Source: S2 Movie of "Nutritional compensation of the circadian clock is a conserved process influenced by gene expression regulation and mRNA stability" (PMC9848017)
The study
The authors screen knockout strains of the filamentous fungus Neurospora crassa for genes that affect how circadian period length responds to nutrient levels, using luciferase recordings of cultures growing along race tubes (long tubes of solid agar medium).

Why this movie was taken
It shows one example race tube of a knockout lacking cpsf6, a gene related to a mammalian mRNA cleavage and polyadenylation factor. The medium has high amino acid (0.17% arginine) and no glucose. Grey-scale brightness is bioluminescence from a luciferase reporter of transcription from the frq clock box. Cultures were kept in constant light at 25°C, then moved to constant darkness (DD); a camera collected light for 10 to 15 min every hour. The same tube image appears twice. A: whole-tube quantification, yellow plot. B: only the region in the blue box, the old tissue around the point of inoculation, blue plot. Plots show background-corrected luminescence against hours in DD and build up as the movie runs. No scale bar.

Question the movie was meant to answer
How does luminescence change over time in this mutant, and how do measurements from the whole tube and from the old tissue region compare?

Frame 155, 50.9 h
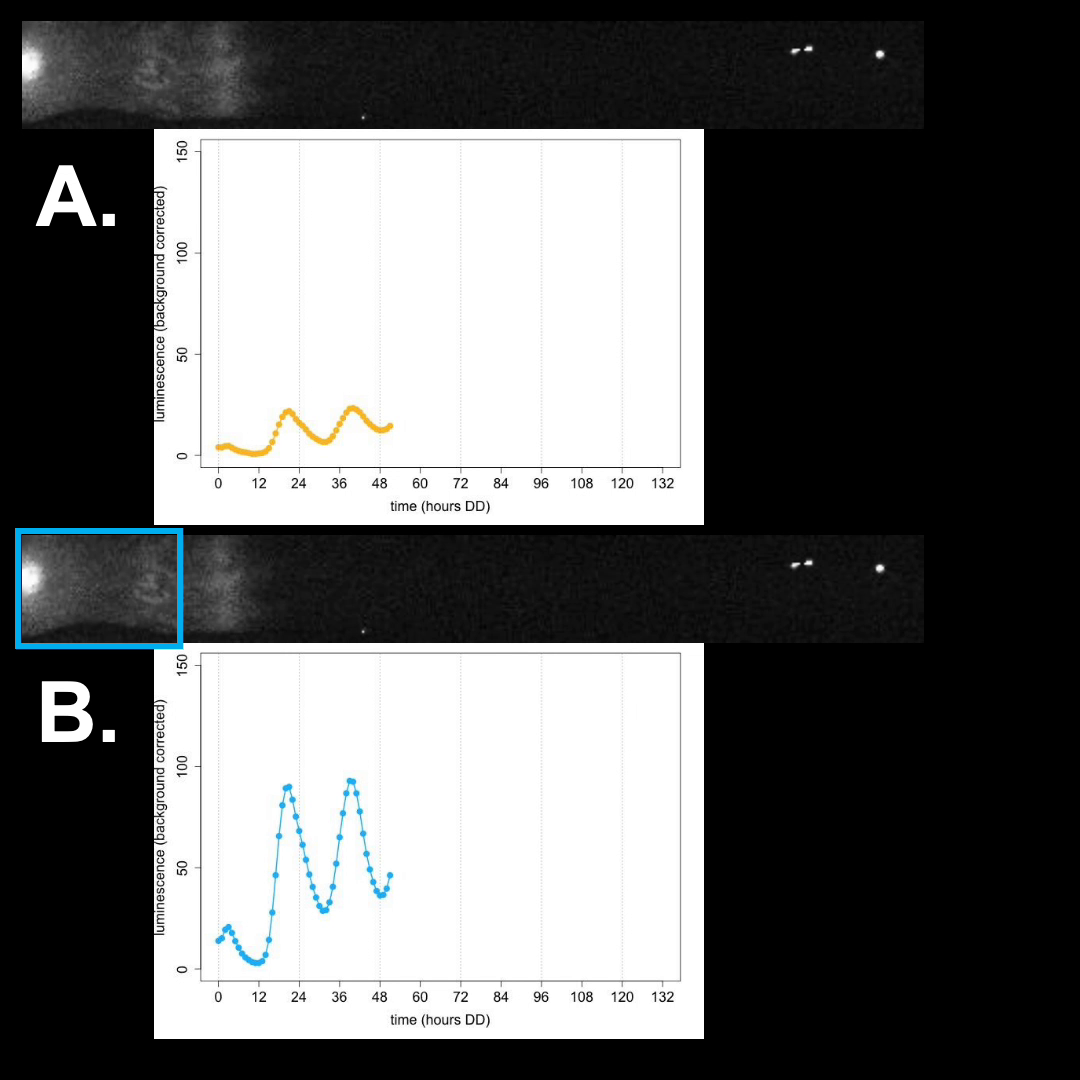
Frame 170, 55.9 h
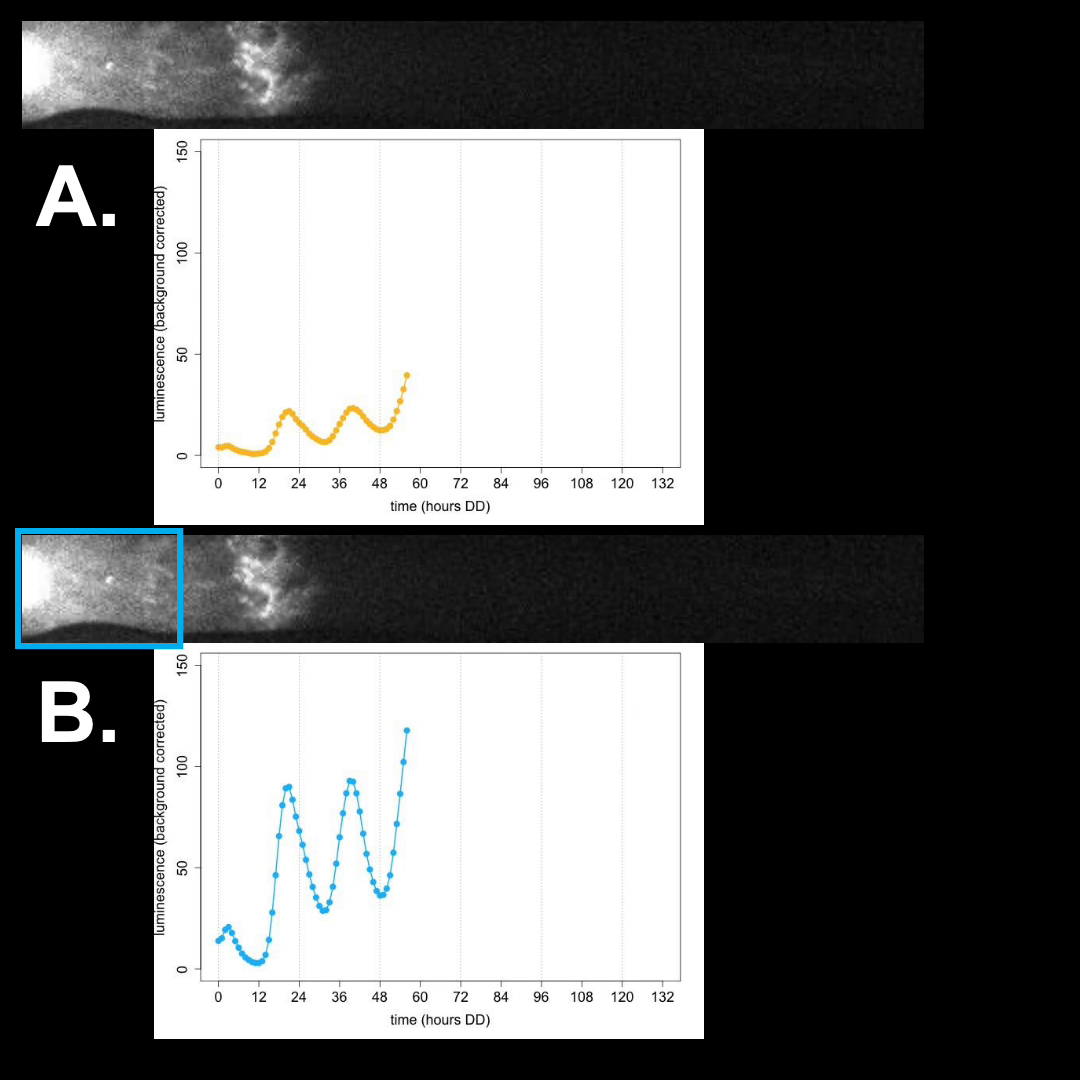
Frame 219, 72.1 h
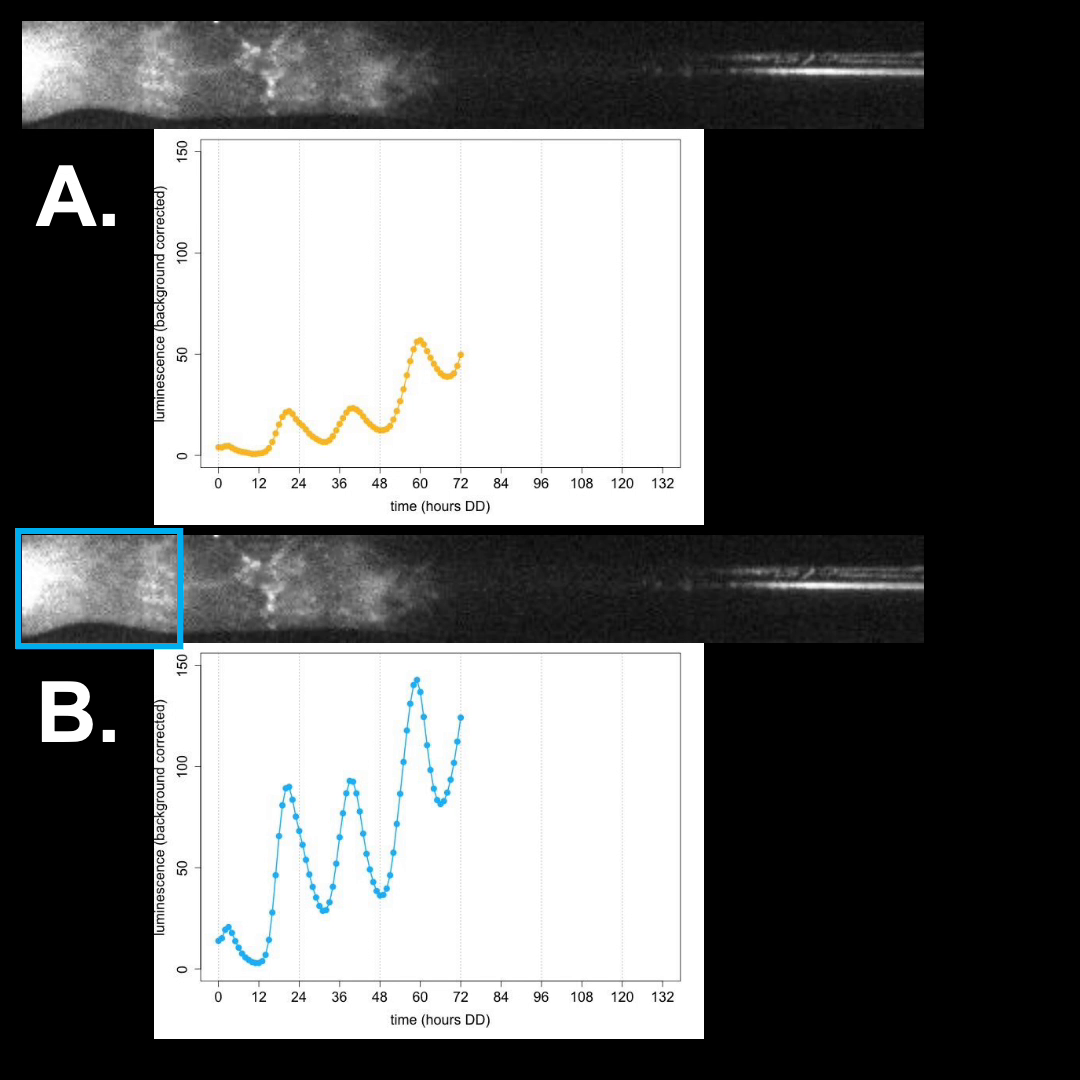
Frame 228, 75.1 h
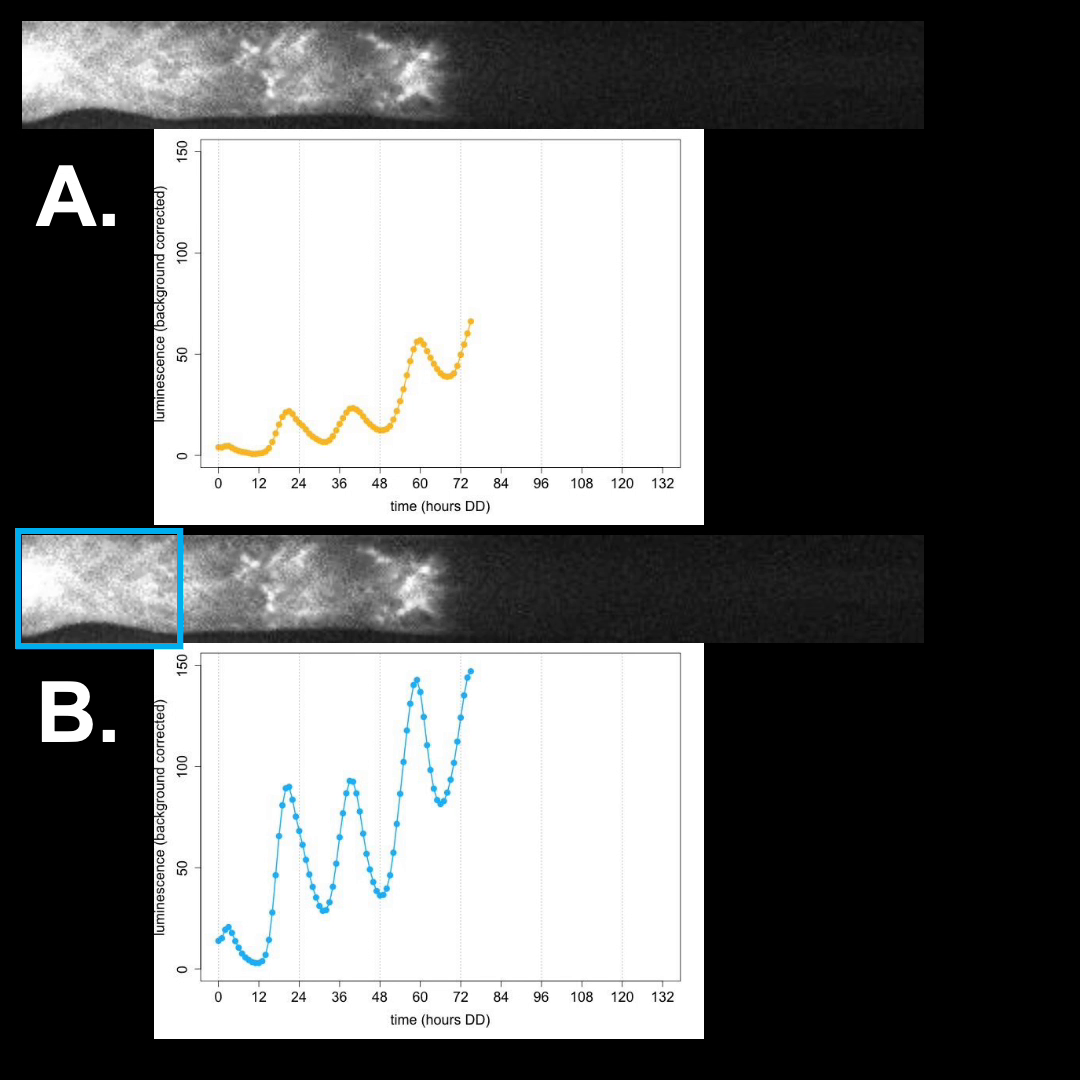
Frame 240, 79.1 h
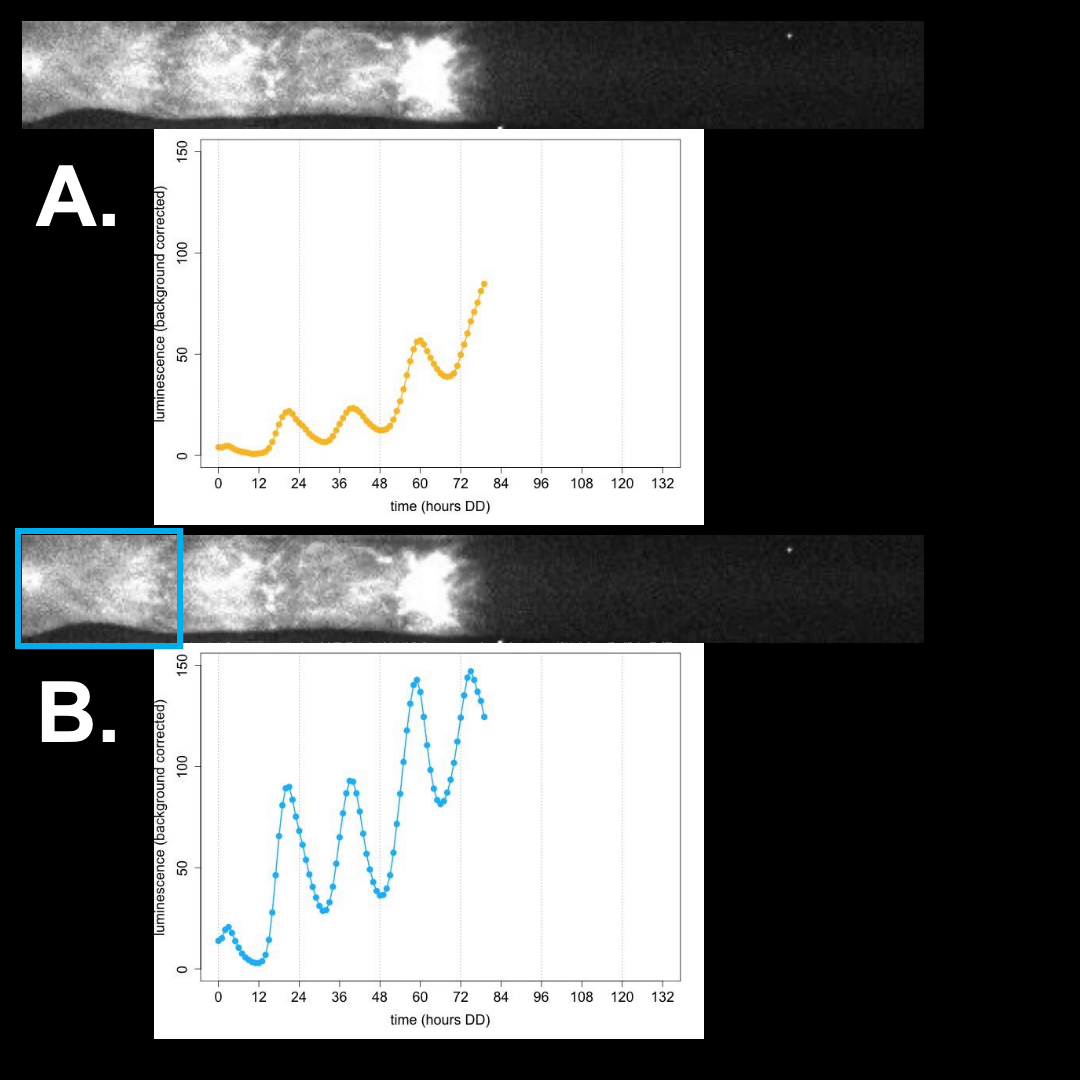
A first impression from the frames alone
Promoter activation travels outward as a wave, with a lag that widens each cycle. Seen: the inoculum brightens first and alone near 50, 66 and 83 h. Glow then appears in the outer box and around the second strand set (about 92 h), and later beside the third set and at the front (about 99-104 h). A similar order recurs at about 104-119 h. The lag is small in early cycles and reaches a large part of a cycle later. Inference: this is probably a kinematic phase gradient from locally different periods, or phase set by when each hypha formed. A coupled wave carried by cytoplasmic flow or a diffusing metabolite is the less likely but more interesting alternative.

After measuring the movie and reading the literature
Fungal clock speeds up first in growth zones
In one tube of this clock mutant the glow seems to spread outward from the oldest tissue, but each stretch of the fungus is keeping its own time: the oldest tissue, and narrow zones laid down about once per daily cycle, switch to a faster clock earlier than the tissue between them.

Two tests cannot be run on this material: cutting the mycelium, and repeating the measurement in a second tube of this mutant. What follows is one tube.

The glow of this cpsf6 knockout seems to start at the inoculation point and move down the tube. I rebuilt the tube as a space-time plot from 130 hourly images and measured when each position peaks. The core observation is real: the inoculum peaks at 73.0, 89.6 and 107.0 h, tissue at 340 px at 79.9, 99.8 and 118.8 h, a lead of 6.9, 10.2 and 11.8 h. Troughs agree, as do the upper and lower halves of the tube. Growth, clipping and scattered light are too small to cause it.

Two parts of the description fail. It is not one outward wave: 4 of 4 zones spanning the tube peak before the tissue on both sides. Nor does the lag widen every cycle: at 105 px it rises to 5.9 h and falls to 2.6 h.

The best reading is that each stretch keeps its own time. Comparing tissue of equal age (25-40 h), 3 of 3 measurable zones run at 16.3-16.4 h while both neighbours run at 19.1-19.7 h, 6 of 6 comparisons. About 1% of shifted zone positions do as well. At age 40-55 h this holds in 4 of 5 comparisons; one zone is slower than its older neighbour. The fourth zone is too young to measure. The zones lie within 17 px of bright flashes the front made once per cycle.

The cause is untested. The authors propose arginine depletion in old tissue; the zones might deplete sooner, or be in a different developmental state. Brightness, a rough proxy for density, predicts phase only weakly, which speaks against a simple density account. Weak coupling between regions is not excluded.

Wild type without nutrients also has leading zones, but the overall gradient is reversed and the lead varies from 3 to 9 h without consistent growth. Its glucose tube is nearly flat where unclipped, and set-2 shows no clear pattern. Strain and medium differ, so none is a clean control.

The source already reports 17.3 h in old tissue against 19.4 h for the whole tube, and Fig 4A plots them drifting apart. The widening lag is that result seen in space. I found no zone effect in what I read or viewed of the source. Period differences making clock waves are known in Arabidopsis. An old paper on clock phase in ageing Neurospora cultures could not be opened, so novelty is uncertain.

Decisive test: local peak times in several tubes of mutant and control on arginine, with cuts between zones or arginine added to one zone.

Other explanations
1. Trigger or coupled wave carried by cytoplasmic flow or a diffusing signal (about 5%). The deciding test, cutting or blocking the mycelium, cannot be run on this movie. For: outward order near the inoculum. Against: zones farther out peak before tissue behind them; steps of about 5 h over about 15 px; lag at 105 px shrinks. Weak local coupling remains possible.
2. Growth, trend, clipping or scatter artefact (about 3%). Against: peaks and troughs agree in both halves of the tube, the result is stable across detrending, scatter is small, and the synthetic tube shows little lag.
3. Phase set at birth with one common period (about 7%). For: wild type without nutrients has leading zones with no clear period difference. Against: in cpsf6 the lead of zones 140 and 254 grows (0.8, 4.9, 6.4, 7.7 h; 2.1, 6.4, 8.4 h).
4. As trigger only: developmental state (aerial hyphae, conidia) rather than depletion; not separable here, about even with depletion.

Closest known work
Nearest: PMC9848017 (source; passages and figures opened): same movie, two-region period difference, so the widening lag follows. Left as new: 3 of 3 measurable zones shorten earlier than same-age neighbours, in one tube.
PMC6695092 (passages opened): in Arabidopsis, organs run at different periods, which with local coupling makes clock waves that persist after cutting. Same principle; differs in organism, and cutting was done.
PMC11189396 (passages opened): synchronised Neurospora hyphae in channels, with a growth-front advection model. Differs: no region-specific period in passages read.
PMC11326708 and PMC3877077 (passages opened): race-tube software and a frq-luciferase reporter; no spatial phase in passages read.
PMC5988422 and PMC5082370: abstract openings only.
Untested leads: Dharmananda & Feldman 1979 on clock phase in ageing Neurospora cultures (recalled; not returned by search; guessed id unavailable), and the prd-1 paper, ref 37 of the source. Either could contain the zone effect.

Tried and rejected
Single outward wave: 4 of 4 zones lead both neighbours. Lag widening every cycle: fails at 105 px, levels at 200 px. Growth, clipping and scatter artefacts: tested and too small. Brightness as a predictor of phase: weak in cpsf6, -0.64 in wild type without nutrients, +0.05 in set-2. Single-cosine periods over 92-130 h jumped from 15 to 23 h at zone borders and were dropped for peak and trough times. Phase singularity near 242 px: low amplitude, not claimed. My earlier statement that the wild-type lead stays 3-4 h was too neat: zone 121 over 190 px is 4.2, 3.8, 2.8 h, zone 276 over 190 px 3.3, 8.8, 4.3 h, and zone 476 over 375 px 3.1 then 7.2 h.

